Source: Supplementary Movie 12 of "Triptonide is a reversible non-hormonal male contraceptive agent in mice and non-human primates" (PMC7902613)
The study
The authors give triptonide by mouth once a day to adult male mice and cynomolgus monkeys, and examine sperm number, shape and swimming, and fertility, during dosing and after it stops.

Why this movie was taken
It belongs to the follow-up after dosing. It shows ejaculated sperm from adult male cynomolgus monkeys given 0.1 mg/kg body weight daily for 10 weeks, then sampled 4 weeks after treatment ended (elsewhere the paper gives the treatment as 8 weeks). Semen was collected by electrical stimulation under ketamine, held at 37 °C for 30 min, and diluted in sperm medium; for analysis it was placed in a pre-warmed counting chamber. No fluorescent marker or stain is described for the movies; the green is the image background and its cause is not stated. Single panel, 720 by 576 pixels, with no clock or scale bar; frame interval and playback speed are not given.

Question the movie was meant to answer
What do sperm shape and movement look like 4 weeks after the last dose?

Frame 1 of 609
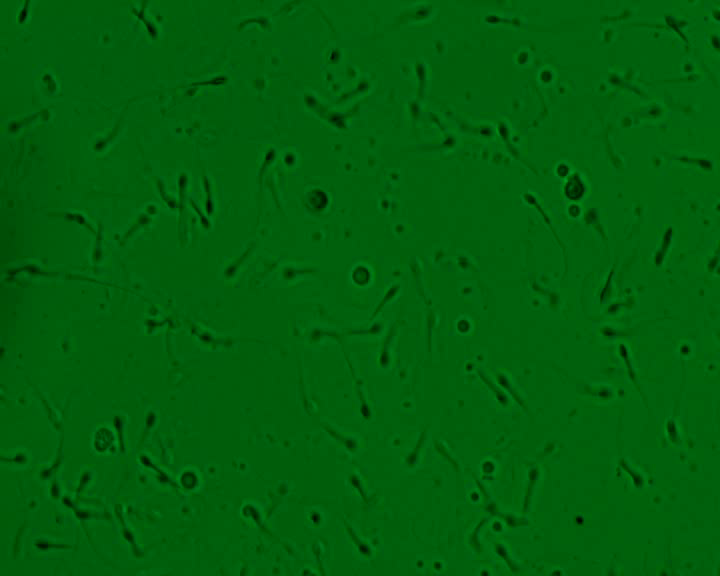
These are ejaculated cynomolgus sperm, each with a compact head carrying the paternal DNA, a mitochondria-packed midpiece and a long flagellum. In mammalian sperm generally, dynein motors slide the flagellar microtubules against one another, and the resulting bending waves push the cell forward. That depends on shape: during spermiogenesis the spermatid must shed its cytoplasm and align its head with its tail, and a folded neck or tail wastes the thrust. Triptonide is reported to disrupt this late remodelling, leaving deformed, poorly swimming sperm. Four weeks off drug is roughly the time a macaque needs for spermiogenesis plus epididymal transit, so many of these cells probably finished shaping with little or no drug present. The movie tests whether they are built and move normally.

The ejaculate already holds plentiful sperm, and many have a distinct oval head in line with a straight midpiece, several with a fine tail traceable well beyond it. Some look bent, doubled or short-tailed, but overlap, tilt and focus could produce that, so I would not yet count them as defects. Scattered round bodies may be immature germ cells, leukocytes or shed cytoplasm; without a stain I cannot tell. A single frame says nothing about beating or swimming.

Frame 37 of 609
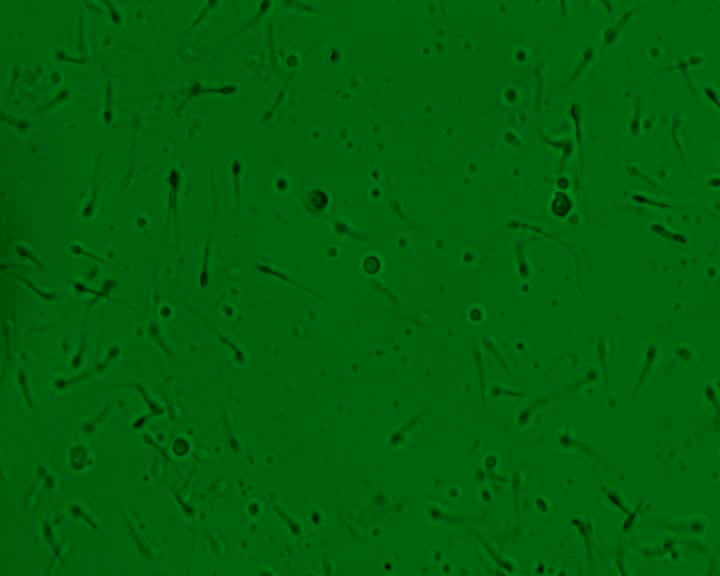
Most of these sperm are swimming under their own power. Nearly the whole population has changed places and headings, while the round bodies beside them moved only a little and one large round cell stayed put, perhaps stuck to the chamber. Fluid flow would carry both together, so the flagella must be supplying the thrust, which needs working dynein and enough ATP. Sperm point in many directions and many have the head, midpiece and tail in line, as effective swimming requires. The small, uneven shifts of the round bodies probably come from drift or passing sperm stirring the fluid.

Not every cell makes headway. A sperm with a long curved tail near the round-cell cluster has barely advanced, and a thick, short body toward one edge has mainly turned in place with no clear tail, possibly a folded or damaged sperm. Without a frame interval I cannot give speeds, and beat shape is not resolved here.

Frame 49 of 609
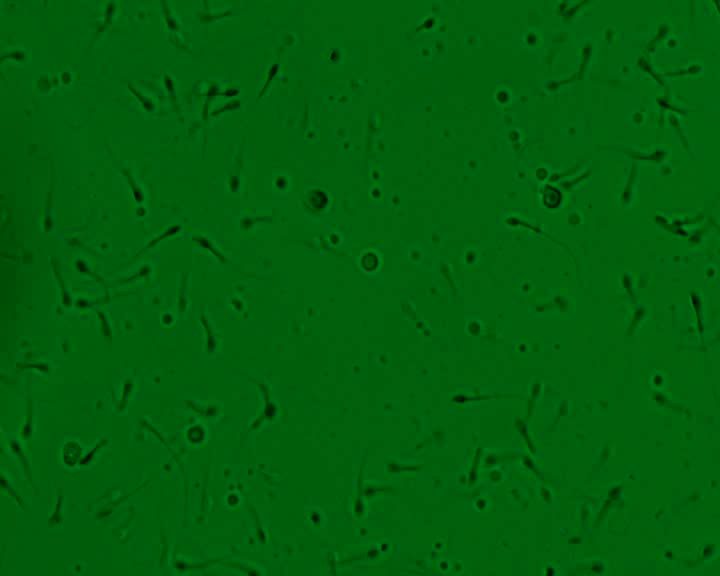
Forward swimming continues, and individual cells can now be followed. One sperm, its head aligned with its tail, travels steadily head-first until it meets a stationary sperm, while another advances in the opposite direction along a nearly straight line, covering somewhat less distance. Opposite headings at the same time are hard to explain by flow, and a straight path usually means the flagellar beat is roughly symmetrical. Below the curved-tailed sperm, what is probably a single cell goes down, bends sharply and turns, making little further progress.

The curved-tailed sperm itself now looks immotile: it holds its place and nearly the same arc throughout, without an obvious travelling bend. Its head and midpiece look aligned, so normal-looking shape does not guarantee motility. Its axoneme may be inactive, or the cell may be stuck. The thick body hardly turns this time. Some immotile sperm occur in normal ejaculates, so these few cannot be blamed on triptonide.

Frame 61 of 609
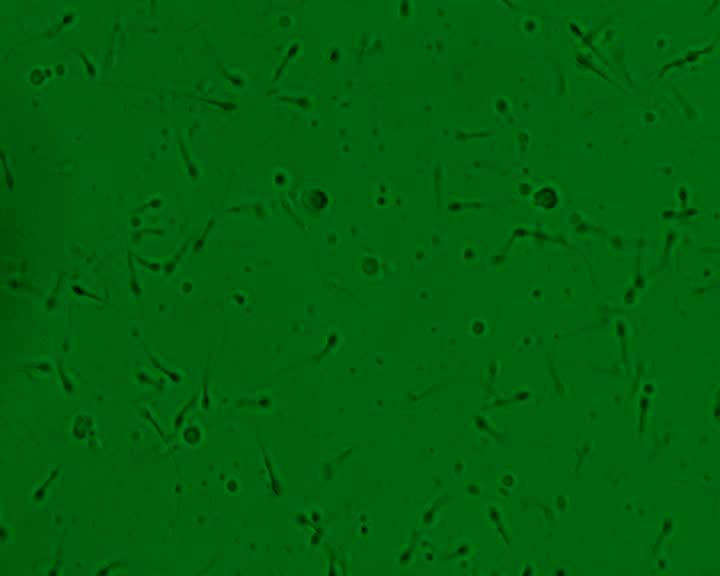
These sperm keep swimming, and they recover their course after turns and contact. The cell probably identified earlier as turning without progress below the curved-tailed sperm straightens, then advances head-first until it meets that neighbour's tail, so I would now read its stall as a brief reorientation rather than failed motility. Another sperm pushes past a small round body near it and keeps advancing with its midpiece trailing straight, while the body is displaced only slightly. Such sustained progress needs a flagellum that goes on delivering thrust, and a head aligned with the tail to use it. A sperm beside the large round cell emerges head-first on its far side, so contact did not trap it.

The curved-tailed sperm still holds its arc and shifts only slightly as others cross it, which strengthens the immotile reading. The thick body rotates modestly without travelling, perhaps jostled by the sperm crowding it. Several cells blur as they leave focus, so a faint or short tail here is not evidence of a defect.

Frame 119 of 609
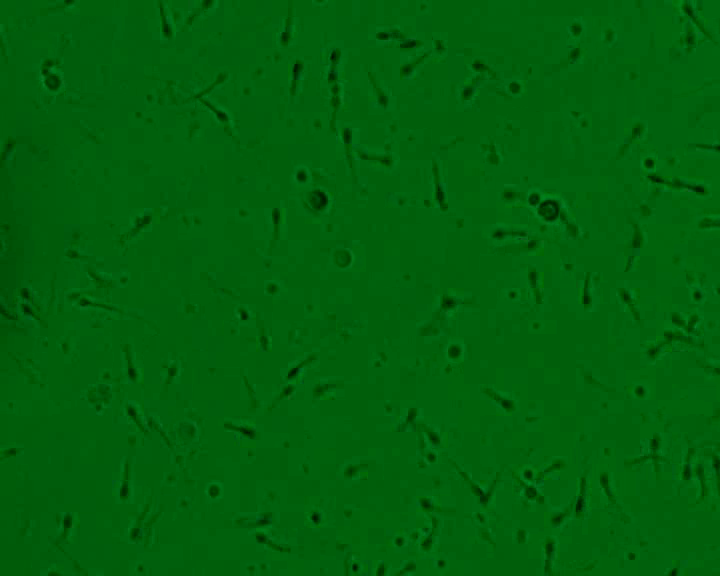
Progressive motility is sustained: swimmers have again exchanged places almost everywhere, so most flagella keep delivering thrust. Several sperm crowd together low in the field and then separate, which looks like crossing paths rather than lasting adhesion or agglutination.

The curved-tailed sperm stays among this traffic and creeps slightly headward. A nearby round body drifts in a similar direction, and the large round cell beside the sperm dips and rises much as it does, so its motion is probably passive. That supports immotility and makes firm attachment to the chamber less likely. A second sperm, with head and midpiece aligned, also keeps almost the same place while its axis tilts modestly. It could be immotile or held at its head; its distal tail is too faint to check for beating. The thick body still does not swim away, shifting only a short distance toward the edge. These non-progressive cells remain a visible minority.

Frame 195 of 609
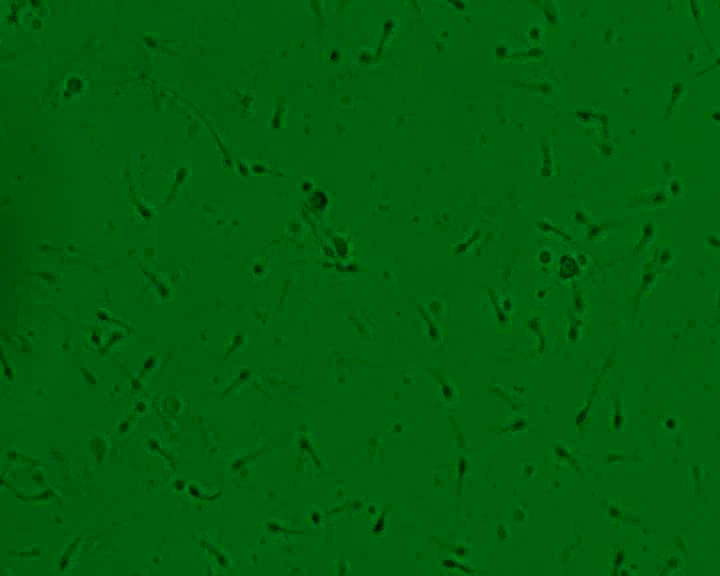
Most of these sperm keep trading places through this interval, so their flagella are still delivering thrust, and that swimming now visibly moves other cells. After several sperm crowd around two round cells low in the field, those cells shift abruptly in opposite directions, which a uniform current would not do; collisions or local stirring probably pushed them. The central round cell never moves, so it is probably stuck to the chamber, but a paler one beside it shifts as sperm reach it.

The second non-progressive sperm drifts only about a midpiece length while keeping nearly the same axis. Another large round cell drifts the same way, so this is probably passive, and firm anchoring at the head looks less likely. Its long, smoothly curved tail is now traceable, so a short tail is not the cause. The first curved-tailed sperm drifts tail-first by more than its combined head and midpiece, reversing its earlier headward creep, as the large round cell near it takes an irregular outline and slips past. It ends with its midpiece pointing toward that cell and its fine tail arcing beyond it. Backward travel is not what a normal forward beat would give, so it strengthens the immotile reading.

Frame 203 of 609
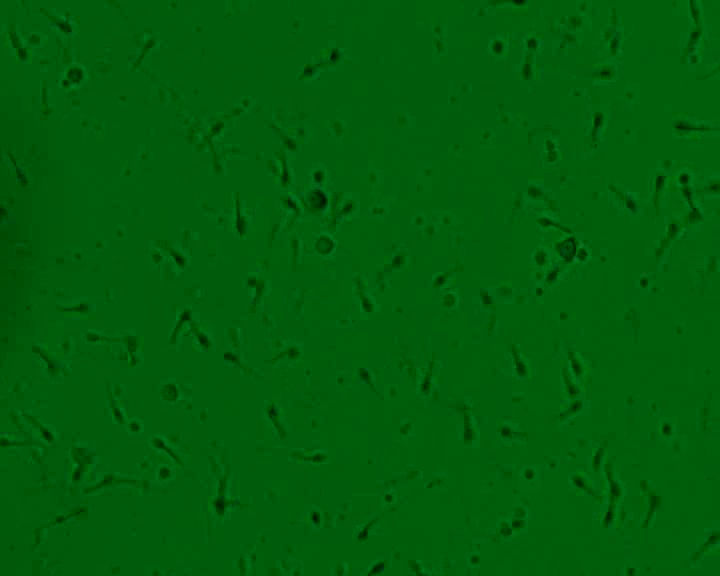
These sperm keep turning flagellar work into directed travel. Three cells below the irregular large round cell advance head-first side by side or in file, covering similar distances on nearly straight tracks with their midpieces trailing in line. That round cell shifts the opposite way meanwhile, so a shared current cannot explain their progress. Another swimmer with a bent midpiece makes headway along an arc, so this bend is compatible with propulsion; an asymmetric beat could produce both the bend and the turn, and I would not call it a folded-tail defect.

The first curved-tailed sperm, now resting beside the round cell, barely moves and keeps its midpiece directed at that cell, which shifts toward it. Since the head hardly follows, rigid attachment looks unlikely, though a slack tail could still be snagged. Near the stuck central round cell, a sperm leaves the paler one, which shifts slightly and is probably free.

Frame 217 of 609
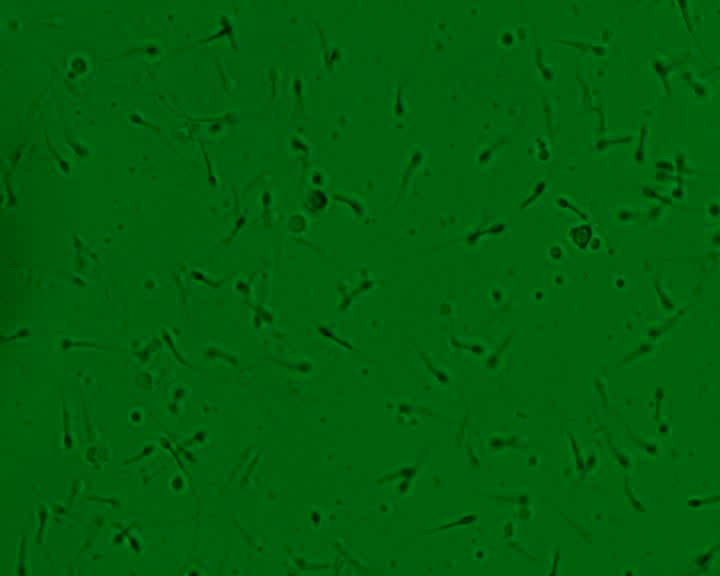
Most of these sperm keep swimming; one near the field's edge advances head-first, its midpiece trailing in line, and keeps its heading as it crosses others. Its progress seems to slow there, perhaps from contact or uneven beating.

The curved-tailed sperm resting beside the irregular round cell now shifts with that cell by a similar amount in the same direction, then both largely hold position. Because its tail can be followed alongside and past the cell, I would reconsider my doubt about attachment: a physical link is again plausible. Yet nearby small bodies move much the same way, so shared local flow remains possible. Another small body farther off shifts the opposite way, which argues against one uniform current.

The paler round cell moves up beside the stuck central cell, confirming that it is free. Several sperm converge around a small round body near the edge and remain crowded there, but this is too brief to call agglutination. A straight-tailed sperm elsewhere drifts sideways with a nearby round cell, probably passively, keeping its axis.

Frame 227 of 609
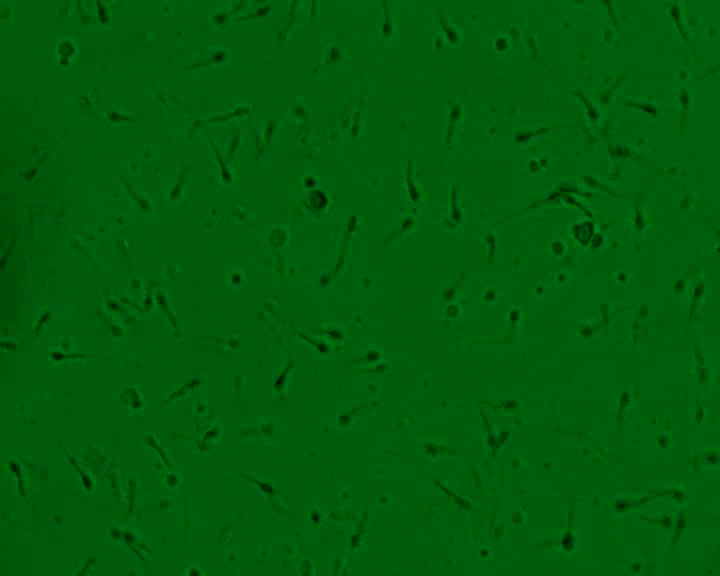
These sperm keep swimming freely, and the crowd near the field's edge breaks up. The cells packed beside one another there separate and leave only scattered sperm, so that contact was brief crossing traffic rather than agglutination, in which heads or tails would stay bound.

New traffic then meets the sperm beside the irregular round cell. One swimmer approaches head-first from one side and others from the opposite side, until they overlap around its head. The resting sperm and round cell stay close together and barely shift, as do the small bodies nearby. Local flow is therefore weak, and the arriving cells must be powered by their own flagella. The resting sperm still shows no progress, but with so little displacement this does not separate tethering from simple immotility. Its new contacts are too recent to call adhesion.

The paler round cell drifts away from the stuck central cell, so their contact did not bind them.

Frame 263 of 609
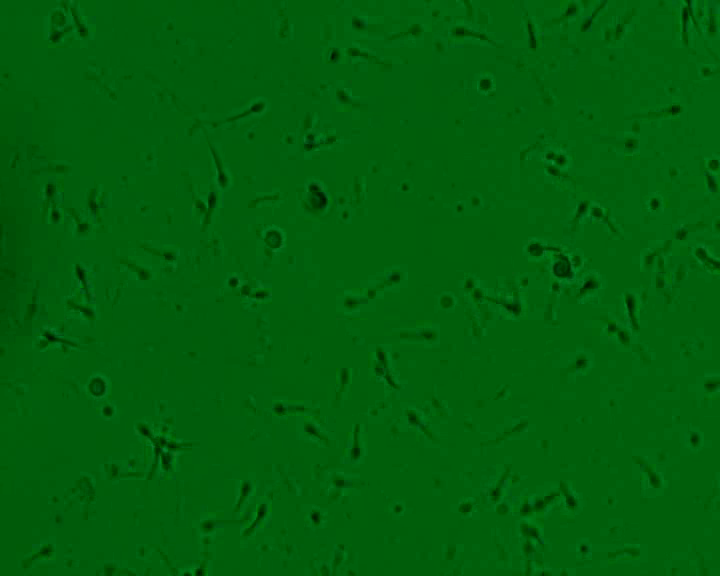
These sperm stay progressively motile, and the swimmers crowded over the resting sperm beside the irregular round cell leave early in the interval, so that contact was also passing traffic. The exposed sperm now gives better evidence for a tether: it moves with the round cell over a longer distance, and its head swings around while the tail end stays at the cell's edge. An attached or snagged tail explains this well, though the small body on the cell's other side keeps pace too, so local flow still contributes. The swing could come from weak beating or from neighbours pushing. The head looks larger at the end, probably because it overlaps a round body.

Another round cell drifts the opposite way, again excluding one uniform current. Two well-aligned, long-tailed sperm above the stuck central cell keep nearly the same place and axis, consistent with immotility despite normal-looking shape. Low in the field, several sperm have just converged into a star-like cluster around a long-tailed sperm that stays put, probably the second non-progressive one; whether they bind or merely cross is not yet clear.

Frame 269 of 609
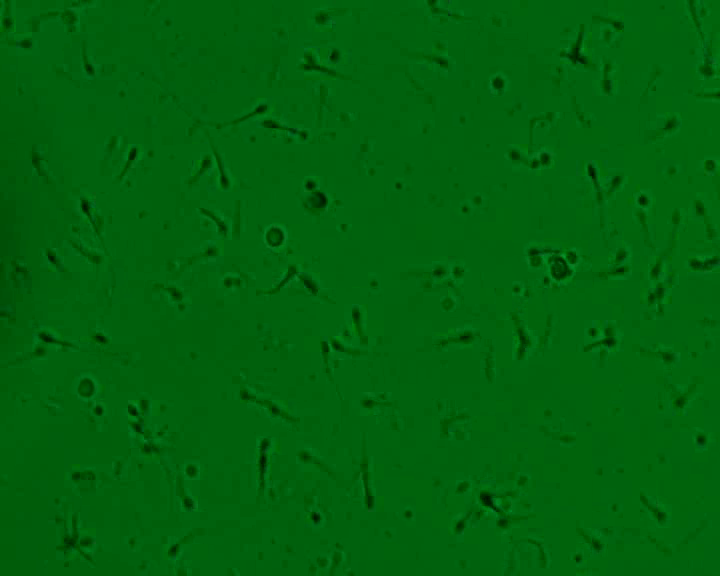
The star-like cluster comes apart, which favours swimmers crossing over lasting head or tail binding. One sperm leaves head-first with its tail trailing back toward the group, and its long radiating neighbours are no longer gathered there. A loose knot of dark heads and small round bodies remains over the long-tailed sperm at its centre, which hardly shifts. That sperm and the round body by it probably acted as an obstacle where swimmers met, not as a glue. New crossings form elsewhere, low in the field and near an edge, but they are too recent to interpret.

The sperm beside the irregular round cell now shows a head distinct from the round body next to it, so its enlarged head was indeed overlap, not a head defect. Both cells barely move, adding nothing on tethering.

The two long-tailed sperm near the stuck central cell keep their places even as a swimmer reaches one head. In contrast, an aligned sperm low in the field, probably followed throughout, creeps head-first by about a midpiece length, so motility here includes slow progress between immobility and fast swimming.

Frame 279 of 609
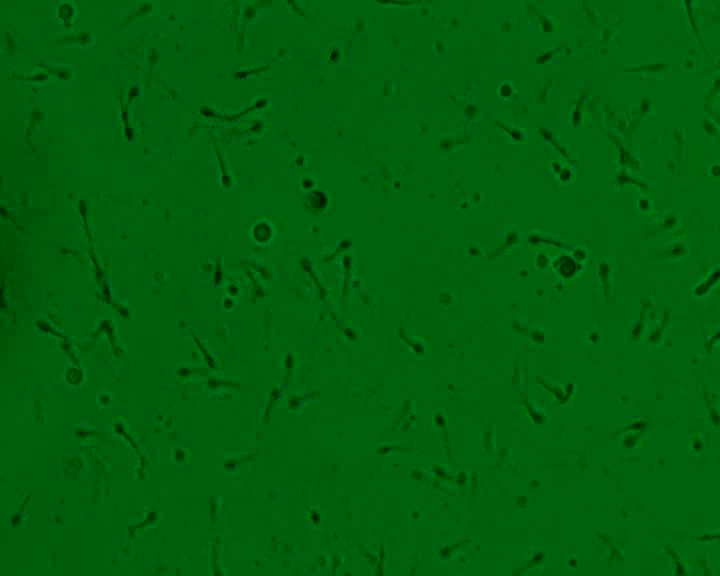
These sperm keep their progressive motility, and the crossings left open last time, low in the field and near the edge, have dispersed. Again this favours passing traffic over agglutination. One well-aligned swimmer passes a pair of small round bodies and keeps its heading; the pair turns and shifts the opposite way, probably stirred or pushed by it, yet stays together.

The resting sperm's head pivots away from the irregular round cell as that cell and its small bodies shift together. Its midpiece straightens while still pointing at the cell, which fits a tether at the tail end, though weak beating could also swing the head.

The thick body swings, returns and swings again without travelling. No sperm visibly strikes it at each reversal, so jostling now explains it less well; it may be a deformed sperm with some residual beating, though local stirring remains possible. The two long-tailed sperm above the stuck central cell stay in place.

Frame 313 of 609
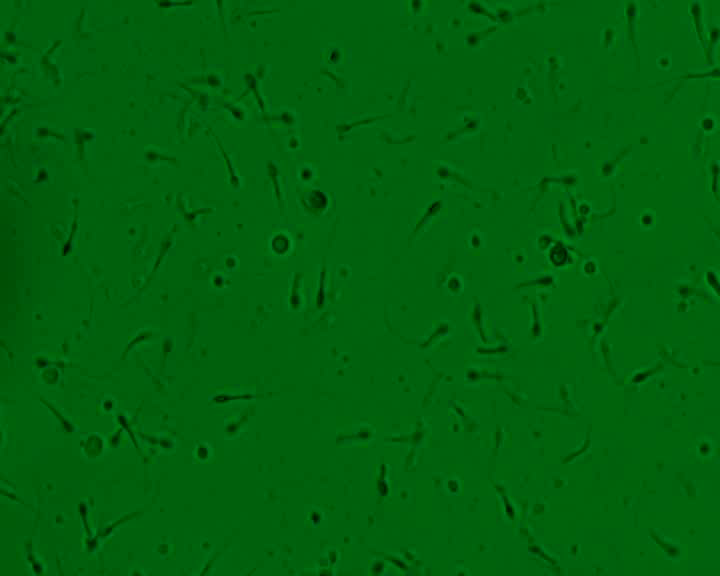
These sperm keep swimming progressively, while the resting sperm beside the irregular round cell slips tail-first and that cell drifts toward it, so its midpiece comes to lie across the cell. The gap between head and cell roughly halves, both moving, and a fine tail arcs freely beyond the far side. That weakens my earlier reading of a fixed tether at the tail end: the attachment may have slipped, or the sperm may only have been lying against the cell. A normal forward-driving beat would not carry it backward, so passive drift is the simplest explanation. By the end, its head overlaps a small round body at the cell's edge.

Two swimmers approach this group head-first from a nearby pair of round bodies, which shift the same way, probably stirred along. Another crowd forms above the stuck central cell and is already loosening, again like crossing traffic. One long-tailed immotile sperm there holds its place; I cannot follow its companion reliably.

The thick body turns further than before, mostly late in the interval, still without travelling; residual beating and local stirring both remain possible.

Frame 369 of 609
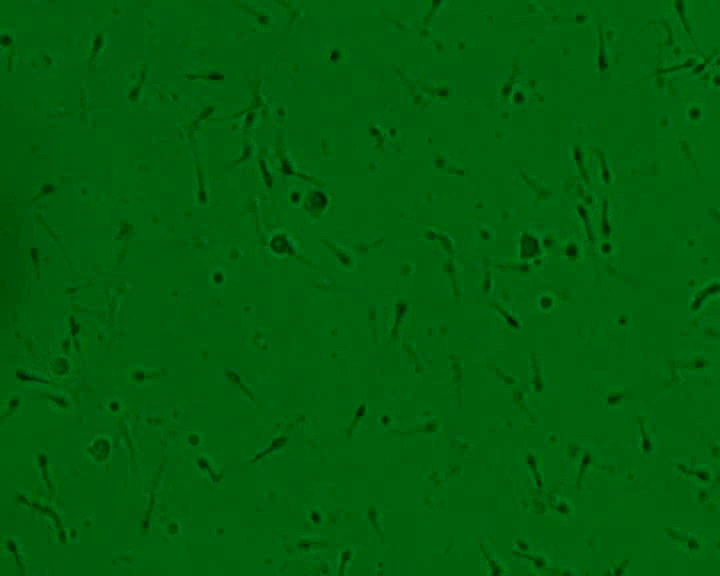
These sperm keep swimming and meeting without binding. A knot of heads below the irregular round cell forms and clears, then several sperm cross in a star-like group that also comes apart. Repeated separation within a short time is what free swimmers with working flagella would do, and it further weakens agglutination.

The resting sperm separates from the irregular cell. At first its midpiece wraps the cell's upper edge while swimmers crowd its tail; then a sperm with the same backward-arcing tail, very probably the same one, lies clear with its head well above the cell. It stays there, head, midpiece and tail in line, without swimming off, while the cell drifts away. Any link was therefore temporary, and release did not restore progress, so tethering alone does not explain its stillness.

A long-tailed sperm near the stuck central cell, probably the immotile one noted before, drifts roughly a midpiece length and then nearly stops, its tail still straight. The thick body turns until its axis tilts the opposite way and looks bent, still without travelling; that is compatible with deformity plus residual beating or passive turning. A sperm now overlaps the paler round cell, too recently to call attachment.

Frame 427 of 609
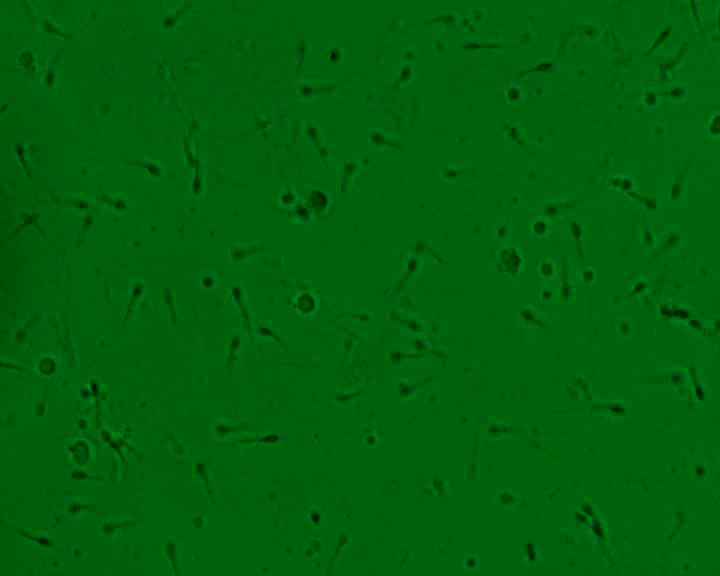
Most of these sperm are still swimming progressively and exchanging places, and contacts again prove brief: the sperm over the paler round cell clears early, and the crossing group beside the irregular cell comes apart. The paler and irregular cells drift in different directions, so no single current carries them.

The thick body keeps turning and shifts about a midpiece length as swimmers repeatedly run into it. Two sperm reach it head-first and make it look like a splayed group of lobes, then leave a single short rod with two swollen ends; later another joins it end to end as a beaded chain. The lobes are therefore mostly visitors, and the rod itself stays coherent. It could be a deformed sperm or two tightly joined bodies, and pushing explains at least part of its turning.

Two head-tail-aligned sperm stay nearly in place despite traffic: the straight-tailed one near the stuck central cell, and the curved-tailed one now free of the irregular cell. Both are probably immotile. Sperm newly gathered near a large round cell low in the field may simply be crossing.

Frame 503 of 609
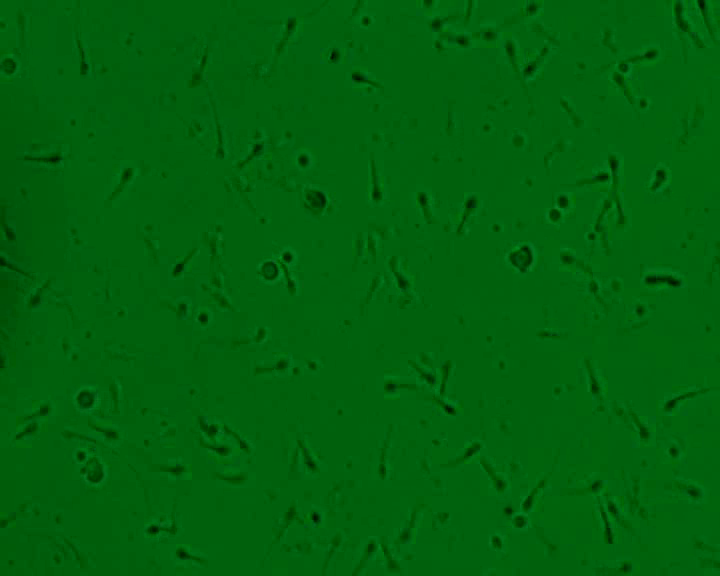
These sperm remain progressively motile and keep exchanging places, and the gathering at the large round cell low in the field disperses, leaving the cell with a small round body beside it. That again favours crossing over binding. The irregular round cell is touched by a sperm head late on, but the swimmer is gone by the end and the cell is hardly displaced, so no lasting attachment formed.

The thick body sheds its visitor early and is again one compact, rod-like outline, turning through vertical and on to nearly horizontal. It looks coherent, but I still cannot tell a deformed sperm from a tight clump. It turns mostly one way and travels little, which residual beating or local stirring could produce.

The freed curved-tailed sperm near the irregular cell holds its place and nearly its axis. It is crossed by swimmers and fades as it leaves focus, but its head and trailing tail can still be found, so it has not swum away; this supports immotility. The paler and lower round cells drift in opposing directions, again arguing against uniform flow.

